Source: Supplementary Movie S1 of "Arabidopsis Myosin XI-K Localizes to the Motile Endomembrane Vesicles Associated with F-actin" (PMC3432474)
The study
The authors tag the Arabidopsis motor protein myosin XI-K with yellow fluorescent protein and examine where it is found in living leaf and root cells, and what it may carry. Myosins XI are motors that work on actin filaments.

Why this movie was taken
It is the basic live view of the tagged myosin in leaf cells. The plants are xi-k xi-1 xi-2 triple knockouts carrying full-length XI-K:YFP made from a genomic copy of the gene. The cells are elongated epidermal cells of the leaf midvein, filmed by confocal microscopy (63x, 1.4 NA objective). Single panel; the green signal is taken to be XI-K:YFP, and no second marker is described for this movie. 40 frames, 512 by 232 pixels. There are no labels, clock or scale bar in the frames seen; frame interval and scale are not stated. The identification rests on the file name and caption.

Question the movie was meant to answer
How is the tagged myosin distributed in these cells, and does that distribution change over time?

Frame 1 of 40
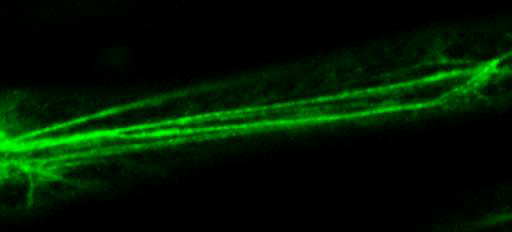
Myosin XI-K is a two-headed motor that, like other plant myosins XI, walks along actin filaments and pulls membrane cargo, which helps drive cytoplasmic streaming. In a long midvein epidermal cell, a large central vacuole confines the cytoplasm to a thin cortical layer and to strands crossing the vacuole, and thick actin bundles along the cell's axis typically serve as the main tracks. This plant lacks its own XI-K, XI-1 and XI-2, so the tagged motor works without untagged XI-K or two of its major relatives. The movie asks where it sits and whether that pattern changes.

At the start, XI-K:YFP is concentrated on several long, nearly parallel cables that follow the cell's axis, merge or split in places, and converge toward both visible ends. These are probably actin bundles loaded with motor or motor-bound cargo, though no actin marker confirms it. Slight unevenness along them could reflect clusters of motor or vesicles. Finer branches fan out where the cables converge, one nearly crosswise, and weaker mottled signal lies between them, probably motor in cortical cytoplasm or on finer filaments. The brightest convergence may hold more motor or simply more cytoplasm and overlapping bundles. One frame cannot show whether any of it is moving.

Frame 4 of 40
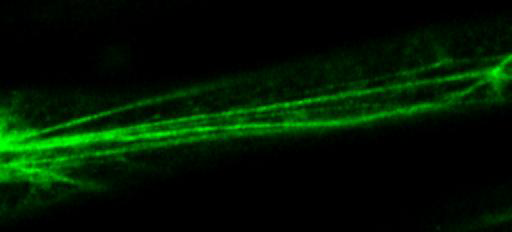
The motor's tracks keep their overall lengthwise layout while being remodelled locally. XI-K:YFP stays on the same main cables, but at the far narrow convergence it draws in progressively from a broad oblique wedge to a compact, star-shaped node with short spurs. The lower cable leading there loses its sharp bend and now reaches the node by a fainter, more frayed link. At the brighter end, the nearly crosswise branch fades step by step, while a neighbouring oblique branch stays and becomes better defined.

Actin bundles probably slide, zip together and separate here, carrying bound motor with them. Motors pulling on filaments or on the cytoplasm around them could supply the force; in other work, losing several myosins XI makes actin less dynamic. Strands leaving the thin optical section could also explain the vanished branch. Brightness along the cables shifts between frames, but no single spot can be followed, so cargo transport is not yet shown.

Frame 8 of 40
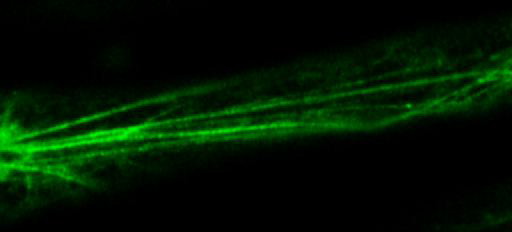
The cell moves the motor-rich far node outward along its axis while the bundles feeding it regroup. The compact node shifts toward that end from frame to frame and reaches the edge of the view by about frame 6, leaving a looser splay of strands behind. It may persist out of sight, so its loss here does not show that it came apart. The lower cable joining it splits into finer strands and regains its sharp bend, as if pull along it had been redistributed. At the brighter end, the thick cable resolves into two parallel strands, and a thin side strand now angles off it toward the upper cable. This fits bundles unzipping and sliding, with motor remaining on the separated filaments, although a small focus shift could also separate overlapping strands.

The long axial cables persist, so the transport layout outlasts the arrangement of its junctions. A small bright spot now sits on a fine strand near the lower cable. It could be a motor cluster or a motor-coated vesicle, but it appears in only this one frame, so neither its motion nor its identity can be judged.

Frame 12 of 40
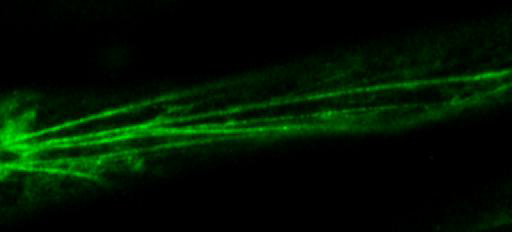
The motor-loaded bundles now bend and swing as well as split. The thin side strand that angled toward the upper cable curls at its outer end into a hook, which then collapses into a short, irregular stub lying closer to the central cable. A strand fixed at one end and pushed or dragged at the other would behave this way, so motors sliding filaments, or streaming cytoplasm, are plausible causes. At the bright convergence, the short lower branch straightens and sharpens while a spur on the opposite side broadens into a wedge. The far splay resolves into two main strands, and the lower cable's bend softens again.

XI-K:YFP also becomes distinctly beaded on the fine strand between the main cables, consistent with motor clusters or small motor-bound vesicles. The earlier bright spot there dims almost in place and is then lost, so it gives no evidence of transport. A small clump appears near the lower cell margin, perhaps a membrane body or tangled filaments. The long cables persist throughout.

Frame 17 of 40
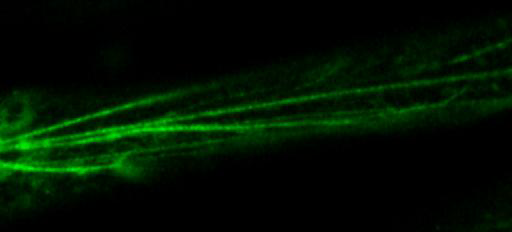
The actin bundles, as reported by the bound motor, are now gaining tracks as well as rearranging them. At the bright convergence, the short lower branch swings toward the cell's axis, brightens and lengthens until it ends in a flared patch near the lower margin. This probably reflects bundling of loose filaments, with the flare a pocket of cytoplasm or membrane where the bundle meets the cortex; whether it is the earlier clump is unclear. At the far end, a new strand builds up over successive frames along the upper margin, either by recruitment of filaments and motor or by moving into the optical section.

On the opposite side of the convergence, the broad wedge steadily thins into a hollow ring, as if motor-rich cytoplasm had drained from around an unlabelled organelle or a bulge of vacuole. The beaded strand fades, while the lower cable frays into a kinked strand with an oblique side branch. Signal over the whole field has fallen by about a quarter since the start, and a neighbouring cell fades too, so general dimming is probably bleaching; the brightening branch and new strand run against that trend. XI-K therefore redistributes around a core of persistent axial cables.

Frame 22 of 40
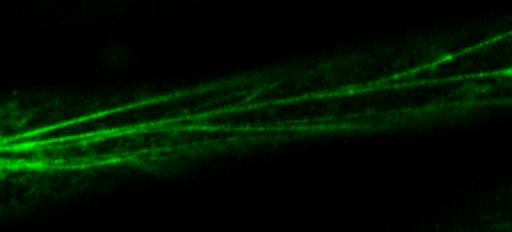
The cell is joining a new track to its stable core. The strand along the upper margin at the far end grows more continuous and reaches inward until it meets the central cable in a Y-shaped junction, with XI-K:YFP beaded along it. One bright spot on this strand, well outward of the junction, is present in the last two frames and hardly moves between them. Filament elongation, zippering onto the central bundle or movement into the optical section could each explain the new junction.

Between the upper and central cables, a short oblique strand appears progressively nearer the bright convergence, changing shape as it goes. If it is one structure, filaments are probably being slid or carried by streaming.

Elsewhere motor-rich structures disperse. The lower cable's kinked far part dissolves into mottled signal, the flared patch spreads and fades as its branch tilts toward the axis, and the hollow ring breaks into irregular wisps. That makes a lasting organelle there less likely than a transient loop of strands or cytoplasm, although an organelle could have moved away. The lower of the central strands dims far more than the field as a whole, so it probably loses motor or filaments, or slips out of the optical section.

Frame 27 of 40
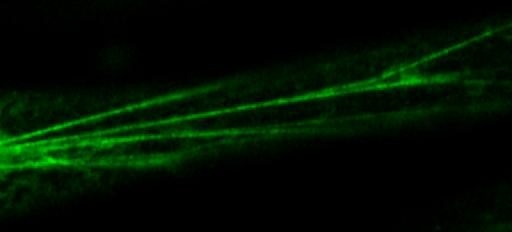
The cell now shows the clearest directed movement of motor-rich material so far. A bright XI-K:YFP mass enters along the central cable from the far end and advances from frame to frame toward the bright convergence, broadening on the way and reaching the Y-shaped junction, while the cable behind it dims and thins. It covers about a fifth of the visible cell length in five frames. This fits motor-coated membrane or a pocket of cytoplasm carried along actin, although a sliding, frayed stretch of bundle could look similar. The spot on the upper strand elongates inward and disperses, so its path is less certain.

The tracks also regroup. The oblique strand between the upper and central cables reaches the central cable and is lost there, probably zippering in or leaving the section. The lower central strand peels away from its partner back toward the convergence, as if the pair were unzipping. The short lower branch loosens into a broader band while its outer end keeps extending away from the convergence, opposite to the mass. Strands bridge the two bright roots at the convergence.

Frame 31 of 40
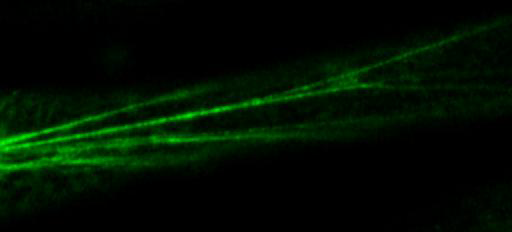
Motor-rich material keeps travelling toward the bright convergence, and the Y-shaped junction travels with it. The XI-K:YFP mass advances by similar steps each frame, but it dims and thins into a triangular web between the fork's arms. Beyond the fork, the upper strand stays straight and the old central cable is reduced to a faint thread. A lone vesicle would not be expected to move the fork, so the mass is more likely a web of motor-rich cytoplasm or membrane at a sliding or unzipping junction. Motors pulling on filaments or streaming cytoplasm could drive this.

Ahead of the fork, the central cable brightens and carries small beads, perhaps motor passed on from the mass. The lower central strand loses signal at its root while a bright stretch appears farther along it, suggesting shifting motor or a bundle segment sliding outward. The convergence also loses signal between its two roots, leaving a gap, and the short lower branch's flared end drifts outward and fades. Material may therefore be moving both ways along the cell.

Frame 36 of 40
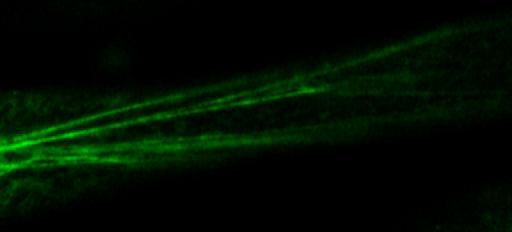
The cell is now moving motor-rich material both ways along its axis. On the lower central strand, the bright XI-K:YFP stretch shifts outward from the convergence over the first few frames, then spreads and dims, leaving a broad, frayed band. From frame 34 a separate patch in that band appears step by step nearer the convergence, so both directions occur along this one band. On the central cable, a small bright bead also appears progressively nearer the convergence, though it barely shifts between frames 32 and 33 before longer steps. If these are one bead, it outpaces the fork and could be motor-bound cargo; other beads nearby make the match uncertain. The myosin XI whose direction was measured in vitro walks toward actin's plus (barbed) end [PMC3437519], so opposite movement would need filaments of opposite polarity lying close together; sliding filaments or opposed streams of cytoplasm remain possible.

The fork keeps retreating toward the convergence, more slowly than the bead, and its web collapses to a small bright tip. Behind it the central cable separates into two fine strands over a growing length, which favours unzipping. The upper cable becomes continuous almost to the fork, suggesting filaments added or brought into the section. The far upper strand blurs, partly perhaps from leaving focus, yet the axial layout persists.

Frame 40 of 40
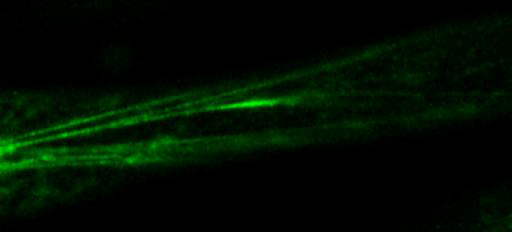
The cell sends a second load of motor-rich material down the central track. A diffuse XI-K:YFP patch appears just behind the retreating fork, condenses into a bright mass, then advances toward the bright convergence while stretching into a streak along the cable with a faint tail. It covers about 5% of the visible cell length per frame, faster than the earlier mass as that one moved with the fork (about 3%). Repeated travel in one direction along this track supports directed movement of motor-coated membrane or cytoplasm on actin. Streaming could carry it too, and some of the brightening may come from entering focus. Whether the streak is tightly packed vesicles or one drawn-out membrane is unclear.

Ahead of it, the fork's web dissolves toward the convergence as the upper cable becomes a continuous, separate strand, consistent with further unzipping. In the lower central band, one patch moves outward, spreading and dimming, while another along the band's upper edge appears progressively nearer the convergence. This strengthens the case for two-way traffic, with the two directions running side by side in one band.

Across the movie, XI-K stays on a persistent axial scaffold, but its distribution changes continually as motor-rich material moves and junctions are rebuilt. The whole field loses nearly half its signal, probably mostly by bleaching, so these moving patches are better evidence of redistribution than general dimming is.

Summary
Myosin XI-K walks on actin and helps drive organelle transport and streaming in the thin cytoplasm around the vacuole. Here XI-K:YFP decorates long axial cables, probably actin bundles, plus beads, larger masses and mottled cortical cytoplasm. Times are frame numbers because the interval is unknown.

From frames 1 to 12, the cell keeps its main cables while side strands fade, split and curl; the far node tightens, then moves outward to the edge of view by about frame 6, leaving a splay. By frame 22, a new upper strand meets the central cable in a Y-shaped junction. From about 12 to 31, the end of the short lower branch extends outward. From about 22 to 31, a motor-rich mass advances toward the bright convergence; the fork shifts little at first, then retreats with the mass once it arrives. Between 31 and 36, beads appear progressively nearer the convergence, while the lower band carries material first outward and then, in separate patches, both ways. By frame 40, a second, faster mass has stretched into a streak on the central track. Motors sliding filaments and carrying membrane, or bulk streaming, could produce these changes. The axial layout persists, although individual cables split, dim or are replaced.

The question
The movie answers the question clearly at the descriptive level: XI-K:YFP is unevenly distributed, and its pattern changes. Frame 1 shows it concentrated along axial cables, with weaker signal between them. Frame 8 adds a discrete spot, frame 22 a newly joined track, frame 31 a displaced fork with beads ahead of it, and frame 40 a bright streak. The successive frames around 22–31 and 34–40 best show motor-rich material changing position.

It answers only partly what the motor is bound to and how it moves. No actin or membrane marker is described, speed cannot be calculated, and focus changes may contribute to some appearances and losses. Signal over the whole field falls by about 45%. Three companion movies, with either XI-K or a vesicle marker, fade similarly, so general dimming is probably mostly bleaching and not motor leaving the cables. In companion midvein movies the vesicle marker SCAMP2 is mainly seen as separate dots, unlike the cable-like XI-K pattern here, though those are different cells and sections.

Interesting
1. The fork retreats toward the convergence as cables separate behind it (mainly frames 28–40). XI-K may help unzip or slide bundles, or streaming cytoplasm may push the web along. I am fairly confident of the retreat, but not of its cause. Imaging XI-K:YFP with an actin marker in z-stacks, then comparing fork movement in triple mutants with and without XI-K, would test this.

2. Motor-rich patches move in opposite directions side by side in the lower band (frames 34–40), as well as on neighbouring tracks. This suggests closely packed filaments of opposite polarity, or opposed streams. Confidence is moderate, because identities between frames are inferred. Faster imaging, photoactivating tagged XI-K on one strand, and mapping actin polarity would test it.

3. Two large masses travel the central track, the second stretching into a streak (frames 37–40). They could be clustered vesicles, drawn-out endoplasmic reticulum or a cytoplasmic pocket. In tobacco-relative leaves, membrane compartments carrying the MyoB myosin receptors move faster than other organelles and are proposed to drive streaming [PMC4591342], so such a compartment is one candidate. Confidence in the movement is fairly high, in identity low. Co-imaging MyoB, ER, vesicle and free cytosolic markers would distinguish these, and actin depolymerization would test track dependence.

